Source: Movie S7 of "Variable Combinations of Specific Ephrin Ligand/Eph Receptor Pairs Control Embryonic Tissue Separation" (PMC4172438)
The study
The authors use early Xenopus gastrulae, tissue explants and dissociated cells to study how ephrin ligands, Eph receptors and cadherin adhesion act at contacts between cells of the same or different tissues.

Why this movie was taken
It is one of a set filming contacts between single cells after changes in adhesion or ephrin/Eph levels. Here all cells are described as mesoderm, from embryos injected with mRNA for ephrinB3 and EphB4, which are normally enriched in ectoderm. Cells were dissociated and plated on fibronectin-coated glass. The image is greyscale, one panel; the signal is a membrane-targeted fluorescent protein (GFP or Cherry, not stated for this movie). Spinning disc confocal, 40x oil objective, two to three z planes merged. Methods give one image every 2 to 5 min; the exact interval, duration and scale of this movie are not stated. The file opens with a text card. Arrowheads and arrows are added by the authors.

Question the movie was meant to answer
How do contacts between mesoderm cells expressing ephrinB3 and EphB4 behave over time?

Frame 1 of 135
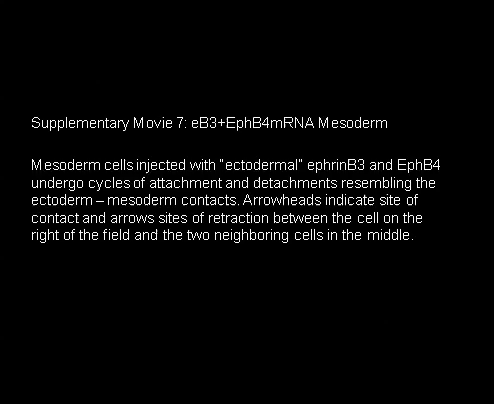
The system is a set of dissociated mesoderm cells from the Xenopus gastrula, crawling on fibronectin, which their integrins bind. Where two such cells meet, cadherins normally join their membranes and actin-driven protrusions widen the contact. Ephrins and Eph receptors act against this: when a ligand on one cell binds a receptor on its neighbour, signalling, typically through Rho-family GTPases and actomyosin, makes the membranes contract and pull apart. In the embryo, such repulsion keeps ectoderm and mesoderm separate, while contacts within each tissue mostly last.

Work on this boundary suggests that selective pairing explains the difference: ectodermal ephrinB3 meets mesodermal EphA4, and mesodermal ephrinB2 meets ectodermal EphB4 (PMC5537356). Mesoderm cells given ephrinB3 and EphB4 would then carry both halves of each pair, so every contact with an equally injected sister could become repulsive. The experiment asks whether this makes mesoderm treat mesoderm as foreign.

No cells are visible yet, so their starting state is unknown. The opening card states the authors' conclusion, cycles of attachment and detachment resembling ectoderm–mesoderm contacts, which the movie still has to show. It also gives the key: arrowheads mark contact and arrows mark retraction, between the cell on the right and two neighbours in the middle. The membrane marker will reveal contacts, protrusions and retractions, but not Eph signalling or adhesion strength directly.

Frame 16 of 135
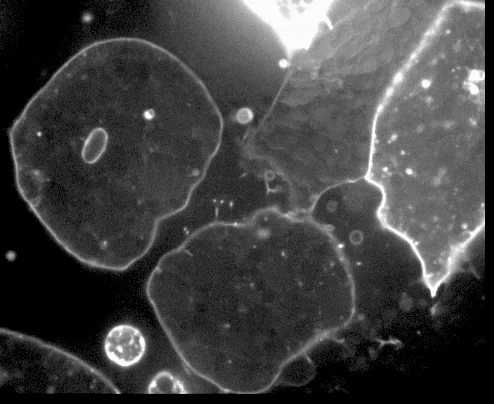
The mesoderm cells begin the visible record already in contact, so ephrinB3 and EphB4 expression has not prevented attachment. A broad, thin lamella spreads from the thick right-hand cell toward the two middle cells, and its leading margin just reaches the lower one. I assign it to the right cell because the authors' card names only that cell as meeting the two in the middle. The intense line between the lamella and the right-hand body would then be the steep edge of a thick body above its own thin sheet; that edge is just as strong where it is free. A border between two overlapping cells remains possible, and an intensely labelled mass above the lamella could be part of such a second cell.

Between the lamella, the right cell's body and the lower cell lies an open gap. The lamella's edge bows inward between its two attachment points, as expected of an actomyosin-tensed margin, and the right cell tapers to a point like a trailing end still stuck to fibronectin. The left cell stands apart with a smooth outline. The gap could be a past detachment or space never closed; with one time point, neither repulsion nor cycling is shown yet.

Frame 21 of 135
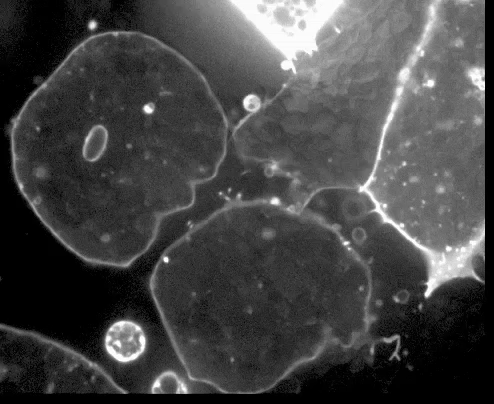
The mesoderm cells are still building and holding contacts, with no clear detachment yet. The right cell's lamella pushes a corner outward until it almost meets the left cell, which has bulged slightly toward it. Actin polymerisation at the lamella's margin probably drives this advance, but a thin dark line still separates the membranes, so adhesion cannot be claimed. The lower cell spreads upward and outward while keeping its narrow link to the lamella.

The intense line between the lamella and the right cell's thick body straightens, its lower end shifting toward the gap. If it is the body's edge, the body is being drawn forward over its own lamella; if two cells overlap there, the balance of pull between them has changed. The gap remains open. The right cell's inward bend beside it has smoothed out, leaving a short spike, perhaps a membrane tether.

The right cell's pointed end has widened into a flat foot, so my earlier reading of it as a trailing end is doubtful; it may be a protrusive or anchoring site.

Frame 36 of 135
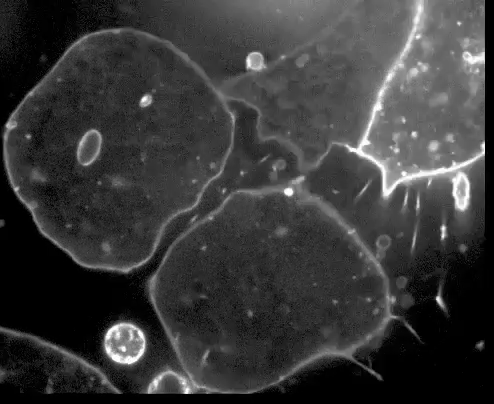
The mesoderm cells now gain one contact while losing grip on the substrate elsewhere. The lamella first draws back, widening the space beside the left cell, then returns as a narrow tip that touches that cell's flank. This is the first sign here of a contact being tried more than once, although the first approach never clearly attached. Its link to the lower cell has pulled in to a short neck; the authors' arrow there marks it as a retraction, but it is partial and the link has not broken.

The right cell's foot has withdrawn, leaving a spike and thin membrane threads. These look like retraction fibres, left where the membrane stayed stuck to fibronectin as actomyosin probably pulled the edge in. The foot was therefore probably an anchor, closer to my first reading. It had no visible partner cell, so its withdrawal is not evidence of ephrin/Eph repulsion. The intensely labelled mass above the lamella has gone from view while the lamella stays, which weakens the idea that it owned the lamella; the line along the right cell's body shifts upward.

The left cell fills in its notch, yet a cleft still separates it from the lower cell. Pace is uncertain, because the movie is held still around the arrow.

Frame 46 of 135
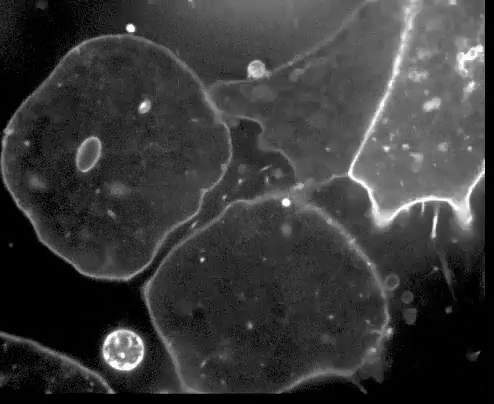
The mesoderm cells are consolidating contacts rather than breaking them. The lamella's tip on the left cell, which the authors mark with an arrowhead as a contact, has widened into a short shared border, so this looks like real attachment and not just a touch. Cadherin bonds forming as actin pushes the lamella forward would probably explain the widening. The lamella also advances toward the lower cell, and the thin neck there becomes a broader junction. The retraction the authors marked there was therefore partial and has reversed without a full detachment.

The right cell's body spreads again where it had withdrawn, planting two feet with an inward-curving edge between them, as expected of an actomyosin-tensed margin held at adhesion sites. It does this facing open substrate, so some protrusion and retraction is ordinary crawling and need not involve ephrin/Eph signalling. The line between body and lamella lengthens and straightens.

The left and lower cells remain separated by a cleft. Much of this interval is a held image, so the pace stays uncertain.

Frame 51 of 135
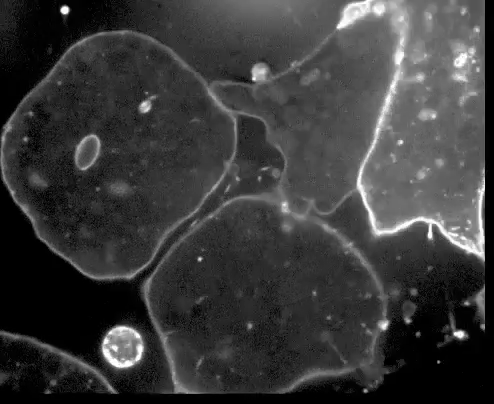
The mesoderm cells keep every contact they had, and the lamella strengthens its hold on the lower cell. Its lower margin, which ran taut from that junction to the right cell's body, now bulges out as a small rounded lobe beside a short spike. Actin polymerisation is probably pushing membrane forward there faster than actomyosin tension can straighten it. The lobe lies against or just short of the lower cell, so how much of it adheres is unclear. The attachment to the left cell persists as a short border, and the gap beneath it stays open.

The right cell's body remodels its free edge: the two feet lose their diffuse fringes, one becoming a sharp corner, while the edge between them flattens and spreads outward on the far side. Its long retraction fibre is reduced to a stub, with fragments probably left on the fibronectin. At its other end an intense fold of membrane appears where the lamella's outer margin reaches the body, as expected if the two are continuous, although an overlapping neighbour could look similar.

Repulsion may be delayed or too weak to break these contacts; a detachment phase is still unseen.

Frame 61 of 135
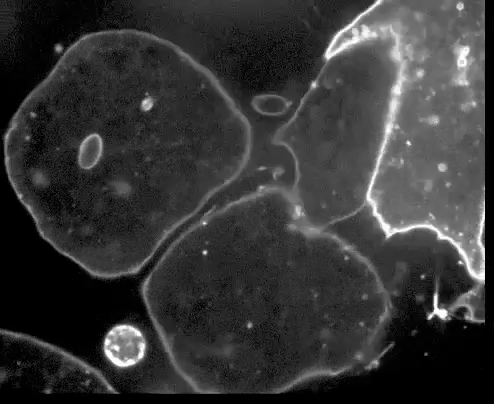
The lamella has now let go of the left cell, the first clear detachment of a contact that had been established. At the site the authors' arrow marked as a retraction, it has shrunk back to a blunt corner across an open gap. The change falls between two successive images, so within a few minutes if the stated imaging interval applies. The left cell does not recoil but bulges into the vacated space, so the lamella did most of the pulling. Eph-triggered Rho–actomyosin contraction could explain this, but nothing here reports it, and ordinary lamella retraction from a weak contact could look the same.

The release is local: the lamella keeps its junction with the lower cell. Its lower lobe and spike have been drawn into a nearly straight margin reaching to the right cell's body, consistent with rising tension. A closed membrane profile in the gap may be a shed fragment or a drifting vesicle.

The right cell's body now extends over the far end of the lamella, whose outer margin ends on it; no other cell body is visible that could own the lamella. It is therefore probably the right cell's own thin sheet.

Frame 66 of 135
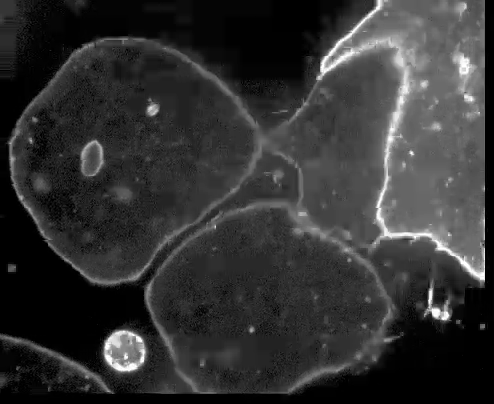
The lamella has reattached to the left cell, completing the first attach–detach–reattach sequence in this movie. A narrow tip again meets the left cell's flank, which has become slightly angular there. Both membranes moved into the gap, the lamella probably more, as expected if actin-driven protrusion resumed once contraction eased. Loss of contact would remove Eph activation and let protrusion recover, which could drive such cycling, but ordinary ruffling of a weakly held lamella could too. The contact is only a point, so its adhesion is uncertain.

Meanwhile the lamella's lower margin advances into the wedge between the lower cell and the right cell's body, lengthening its contact with the lower cell. The tension I inferred from its straight margin was therefore brief. Contacts on the same lamella thus follow different courses, which favours local control over whole-cell repulsion. The left and lower cells keep their cleft. The image was held until this change, so its exact speed is unknown.

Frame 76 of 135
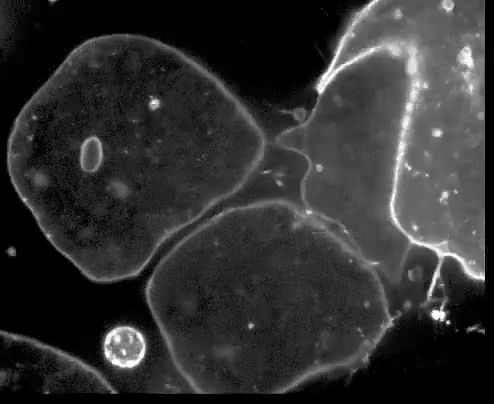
The lamella is letting go of the left cell again, a second release from the same neighbour. Its tip has shrunk to a short point just short of the left cell's flank, with faint signal between them, so a thin membrane bridge may remain. The left cell follows with its angular corner instead of recoiling, so contraction again seems to lie in the lamella. Eph-driven actomyosin contraction would fit, but so would slippage of a point contact. A small ringed vesicle and thread beside the tip may be membrane left behind.

Elsewhere the same lamella advances, extending a thin lobe along the lower cell into the space below the right cell's body. The lobe's margin comes out from under the body's edge, which runs on smoothly above it, more like one cell's sheet spreading beneath its body than two cells abutting. The authors' arrow marks the lamella–lower cell junction as a site of retraction, and two membrane lines now run side by side there; this could be early separation or overlap, but not yet a clean break. Repeated release beside continued spreading strengthens the case for local control.

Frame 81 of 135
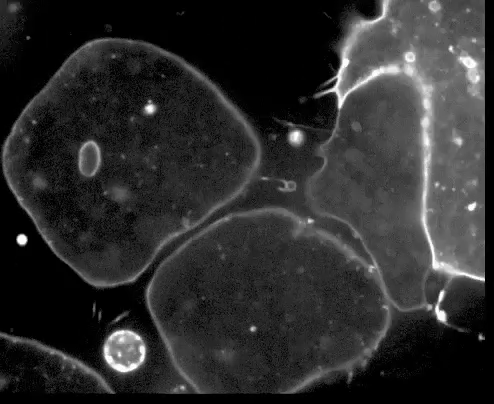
The lamella is now peeling off the lower cell as well as the left one, so withdrawal reaches a junction that had narrowed before but held since the record began. A dark cleft has opened along much of that junction, leaving the membranes together only farther down. The lower cell keeps its outline and a bright membrane spot at the old junction, so the lamella probably did most of the withdrawing. The paired lines seen earlier were therefore probably early separation. Eph-driven actomyosin contraction fits, but a lamella that overlapped the lower cell could also have slid off it.

The left cell's contact is now fully released: the lamella tip is gone, leaving a wide gap and a thin thread, probably a retraction fibre, while the left cell's corner rounds off.

The lamella meanwhile extends its lower lobe past the right cell's body, so contraction remains regional. That body's own upper edge retracts beside short spikes facing open substrate, again consistent with ordinary crawling.

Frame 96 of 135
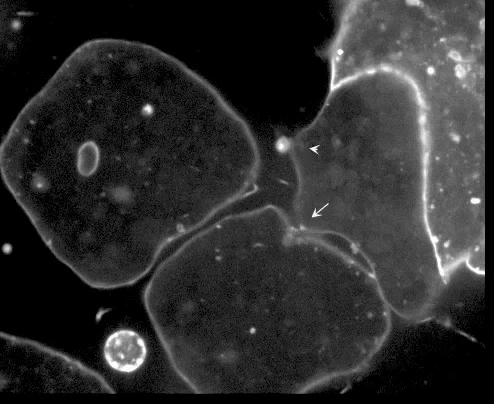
The lamella has switched back to protrusion and regained the lower cell, so this second junction now also shows release and reattachment. The authors' arrowhead flags its lower corner just before it meets the lower cell near the bright membrane spot left by the old contact, while a lens-shaped cleft remains between there and the surviving junction farther down. Adhesion has thus restarted at a point, perhaps where residual cadherin or a membrane tether remained, rather than by zippering along the border. The lower cell also pushes up a peak beside the contact, so both cells contribute. An arrow then appears on this same contact, so the authors read it as about to retract, although no break is visible yet.

Toward the left cell, the lamella broadens and sends out a corner as far as a bright particle, where a second arrowhead sits, but open space remains. The left cell has a small spike, perhaps retaining the former thread.

Renewed actin-driven advance after separation fits relief from Eph signalling, though ordinary protrusion cycles could do the same. The right cell's upper spikes and lower foot have withdrawn, leaving a fibre beside the advancing lobe. The image was held before this change, so its exact speed is unknown.

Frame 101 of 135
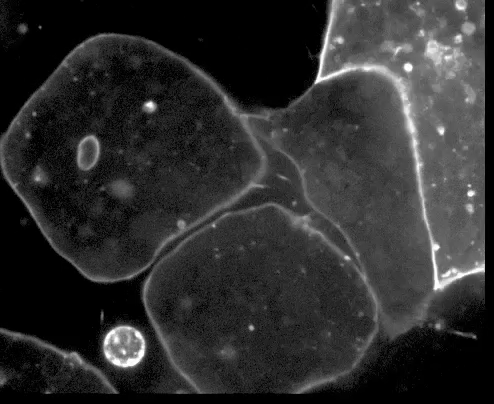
The lamella now regains the left cell while losing the lower one again, so its two cycling contacts move in opposite directions at once. It sends a broad corner across the gap to the left cell's upper flank, where thin membrane lines cross and a sheet probably overlaps that cell. The left cell bulges slightly to meet it. The contact is wider than the earlier point attachment, but overlap is not proof of adhesion.

At the lower cell, the point contact has failed: the lens-shaped cleft has opened into the main gap, and membranes meet only farther down. The lower cell keeps its peak and bright spot, now with short spikes, so the lamella did most of the retreating. Local Eph-driven contraction would explain this, but the leftward advance might also have pulled a weak contact loose.

The lower lobe becomes angular and diffuse, probably thinning as it spreads. The line along the right cell's body straightens without opening. If it is the edge of the lamella's own cell body, it tells us nothing about repulsion; only if a second cell lies there would it be a contact that does not cycle.

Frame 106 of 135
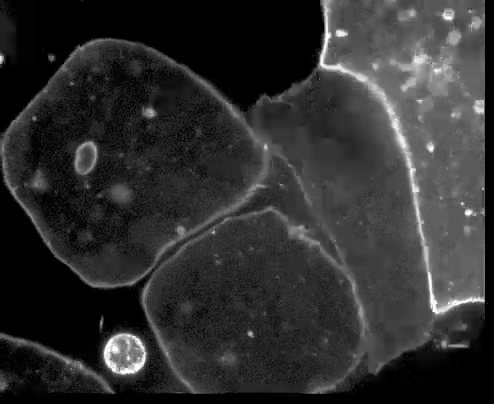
The lamella keeps hold of the left cell but shifts where it holds. The sheet that reached over the left cell's upper flank has drawn back, its free margin now rounding away and leaving a narrow wedge, and the two membranes meet along a short stretch farther down beside a bright membrane spot. What looked like overlap was therefore mostly not retained. The left cell bulges a little at the new site. Actin-driven advance low on the margin and withdrawal above it would give this shift, with cadherins possibly holding the short contact, though the marker shows neither.

Beside the lower cell, the membranes come together over a longer stretch, shortening the cleft from below without sealing it: the lower cell's flank has shifted inward while the lamella follows it and pushes its lobe onward. The lamella also lengthens as the right cell's body spreads downward.

The opposite behaviour of the two cycling contacts was therefore brief. If Eph repulsion acts here, it is patchy within a single contact, although spontaneous lamella cycles still fit. Blocky compression makes the finest edge detail unreliable.

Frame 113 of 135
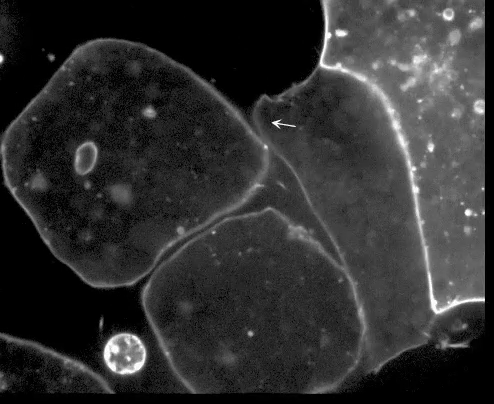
The lamella shows no new attachment or release in this interval: the image is held, and the apparent edge changes come from it becoming clearer. This is therefore not evidence that the contacts were stable in real time.

The clearer view confirms how little holds the lamella to the left cell. They meet only along a short stretch near a bright membrane spot; above it, the lamella's margin rounds away from the left cell's flank, leaving a narrow wedge. The authors now place an arrow there, which by their key marks a retraction. The wedge is thus probably contact already given up, since the lamella's sheet had reached this part of the flank one image earlier, but the remaining stretch has not broken.

Toward the lower cell, the lamella's free edge is a smooth, gently curved line between its two attachments, probably under actomyosin tension. The cleft there remains open, and the line along the right cell's body is unchanged.

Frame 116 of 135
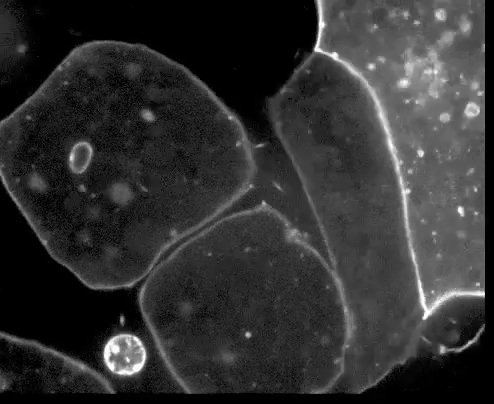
The lamella has let go of the left cell for the third time, at the contact the authors' arrow marked as retracting, so the wedge above it was probably the start of peeling. Its edge has pulled back into a nearly straight margin, leaving an open gap where the two cells met. This time the left cell's corner also draws back and rounds off instead of following, so both sides contribute, as expected if Eph signalling triggered actomyosin contraction in each; elastic recoil after a stretched contact failed would look similar. A short spike beside the left cell is probably a remnant of the attachment. The gap stays slightly brighter than open substrate, so a thin sheet or out-of-focus membrane may still span it.

The release is again local. The lower cell's junction persists farther down, and the edge of the right cell's body shifts toward the retreating margin, so the lamella narrows from both sides. Repeated release from the same neighbour strengthens the case for cycling, but does not identify its cause.

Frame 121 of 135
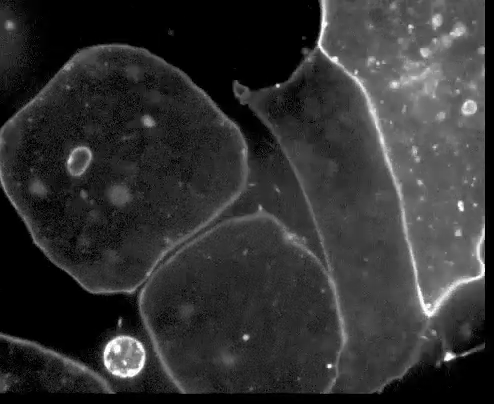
The lamella has resumed protruding after its third release but has not regained the left cell. It now sends a tapered projection toward that cell's upper flank, beyond the former contact, with a small membrane loop at the tip that is probably a ruffle or bleb. The margins on both sides of the projection curve inward, as expected if actin-driven advance anchored the tip on fibronectin while actomyosin tension drew in the edges between attachments.

The left cell becomes rounder and sends nothing out to meet it, so renewed advance lies in the lamella alone. That fits protrusion recovering once Eph contact is lost, but a spontaneous lamella cycle would look the same. The faint signal low in the gap persists, so a thin sheet may remain there while the space above is clear.

The lamella keeps its junction farther down on the lower cell, so this cycle remains local. The right cell's body remodels its lower free edge, again consistent with ordinary crawling.

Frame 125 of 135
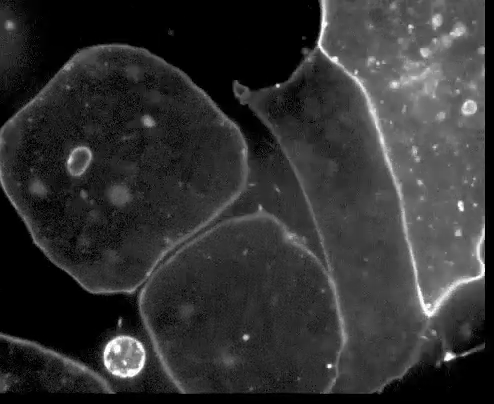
The lamella makes no new contact and loses none here; the image is held on the same moment, so this says nothing about how long its projection stays extended or whether it will regain the left cell.

The still view does sharpen one caveat about the third release. The space enclosed by the left cell, the lower cell and the lamella's margin carries a faint, even membrane signal with a few small bright specks, while the space above it is as dark as open substrate. That signal ends in faint streaks just below the projection, as a very thin sheet or retraction fibres on the fibronectin might. If a sheet remains, the lamella's thicker margin has withdrawn while some membrane still spans the gap, so the release may be less complete than the outlines suggest. Out-of-focus membrane in the merged planes could look similar, and the marker cannot show which cell owns it.

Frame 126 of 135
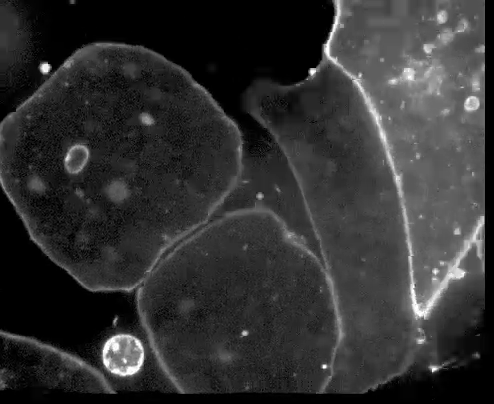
The lamella's projection stalls and rounds up before it has regained the left cell, so this attempt ends without attachment. The tapered tip and its membrane loop have folded back a short way into a blunt, diffuse corner, while the part just behind the tip has broadened rather than withdrawn, which fits a ruffle collapsing as actin-driven advance loses its direction. The left cell also draws in slightly, which widens the gap. With no visible contact at the tip, this loss of the point is better explained by ordinary protrusion–retraction than by local Eph repulsion, unless contraction from the earlier release persists or the faint sheet below still links the cells.

The right cell's body contracts more strongly: its lower free edge has pulled from a notched shoulder into a steep, nearly straight line, leaving membrane clumps and broken fibres beside it. It faces no visible partner there, so this again looks like crawling under actomyosin tension. The lower cell's junction with the lamella persists. The left–lower cleft narrows toward its upper end, though fine edges are unreliable in this blocky image.

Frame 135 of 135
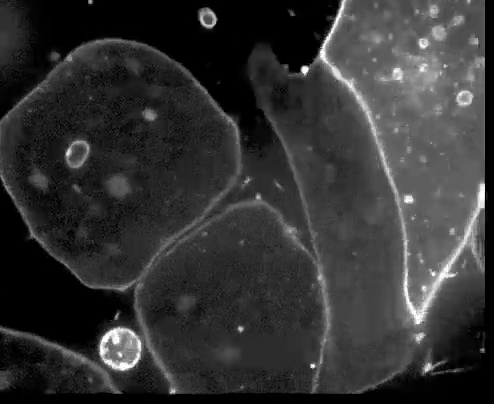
The lamella protrudes again but turns away from its former partner: its blunt corner has become a rounded, diffuse finger over open substrate, alongside rather than toward the left cell. Actin-driven advance has probably resumed where fibronectin is free, and the left cell again sends nothing to meet it. The third release is therefore not followed by a visible reattachment before the record ends.

The junction with the lower cell persists and shifts with both cells, while that cell's peak and spikes smooth out, as if its cortex were rounding up. The line along the right cell's body has a small lens-shaped swelling near its upper end that could be a membrane pocket or vesicle.

Overall, one lamella, probably the right cell's, attached to and left the left cell three times and partly cycled with the lower cell. That supports cyclic, local detachment, but without control cells in this movie, ephrin/Eph repulsion remains an inference. The line along the right cell's body never opened, but is probably not a cell contact. Image holds prevent exact timing of the cycles.

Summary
Mesoderm cells crawl on fibronectin by extending and withdrawing actin-driven lamellae, and contacts persist only if adhesion outlasts contraction. EphrinB3 and EphB4 should add repulsive ligand–receptor pairs between sister cells, probably acting through Rho-family GTPases and actomyosin.

One thin lamella, most likely the right cell's, already touches the lower cell at frame 16. It touches the left cell at 36, holds a short border by 46, and is off by 61. It touches again at 66, is nearly or fully off at 76–81, returns by 101, slips down the flank by 106 and is off by 116. A new projection (121) rounds up without attaching (126), and a finger then extends over open substrate (135). Against the lower cell, the lamella narrows and recovers (26–46), peels partly by 81, regains a point by 91 and loses it by 101, but stays joined farther down.

The record holds 17 different images, each repeated. If they are consecutive at the stated 2–5 min, it spans roughly 32–80 min, and the left contact forms every fourth image, about 8–20 min apart.

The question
Contacts are intermittent and local. The movie answers the descriptive question fairly clearly for the left cell (46, 61, 66, 81, 101, 116) and partly for the lower cell (81, 91–96, 101). The authors' arrowheads and arrows, which mark contact and retraction, agree. The second left contact was only a point, and a faint sheet may span the gap after the third release.

Control mesoderm in Movie S4 behaves differently: contacts formed there persist to the end, so repeated release is not simply what these cells do on fibronectin. That supports an effect of the injected proteins, but one field of each, with control morpholino rather than control mRNA, cannot prove it. Wild-type ectoderm–mesoderm contacts (Movie S1) also open, re-probe and open again, with wider gaps than here. Eph signalling is not reported; cadherin-depleted mesoderm also detaches (S5), and Movie S6 attributes that to ephrin–Eph because removing EphB4 stops it. No such rescue is shown here, and unpartnered retractions (36, 126) are ordinary crawling.

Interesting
1. The bright line between the lamella and the right cell's thick body never opens. It is probably the edge of that body over its own sheet, because the authors mark the lamella's contacts as the right cell's and no other body is seen after 36. If it separates two cells, it is a stable contact amid cycling ones. I am fairly confident it is one cell, not certain. Different membrane colours in each cell and z-stacks would tell.

2. The left and lower cells keep a narrow cleft along closely matching edges (51–135). They may repel before adhering, or simply lack protrusions there. The cleft is clear in the planes shown, though it narrows late; repulsion is a guess. Full z-stacks, a cadherin reporter and Eph kinase inhibition would test it.

3. Threads and a ringed vesicle lie in the gap after release (81), and a faint signal remains later (116–135). Retraction fibres also span gaps at the natural boundary (PMC3046958), and in Movie S1 a patch of mesoderm membrane stays on the glass. Incomplete ligand–receptor severing could leave membrane behind, but adhesion to fibronectin seems as likely. My confidence is low. Tagged ephrin and Eph in separately coloured cells, compared with unpartnered retractions, would show whether the remnants carry both.

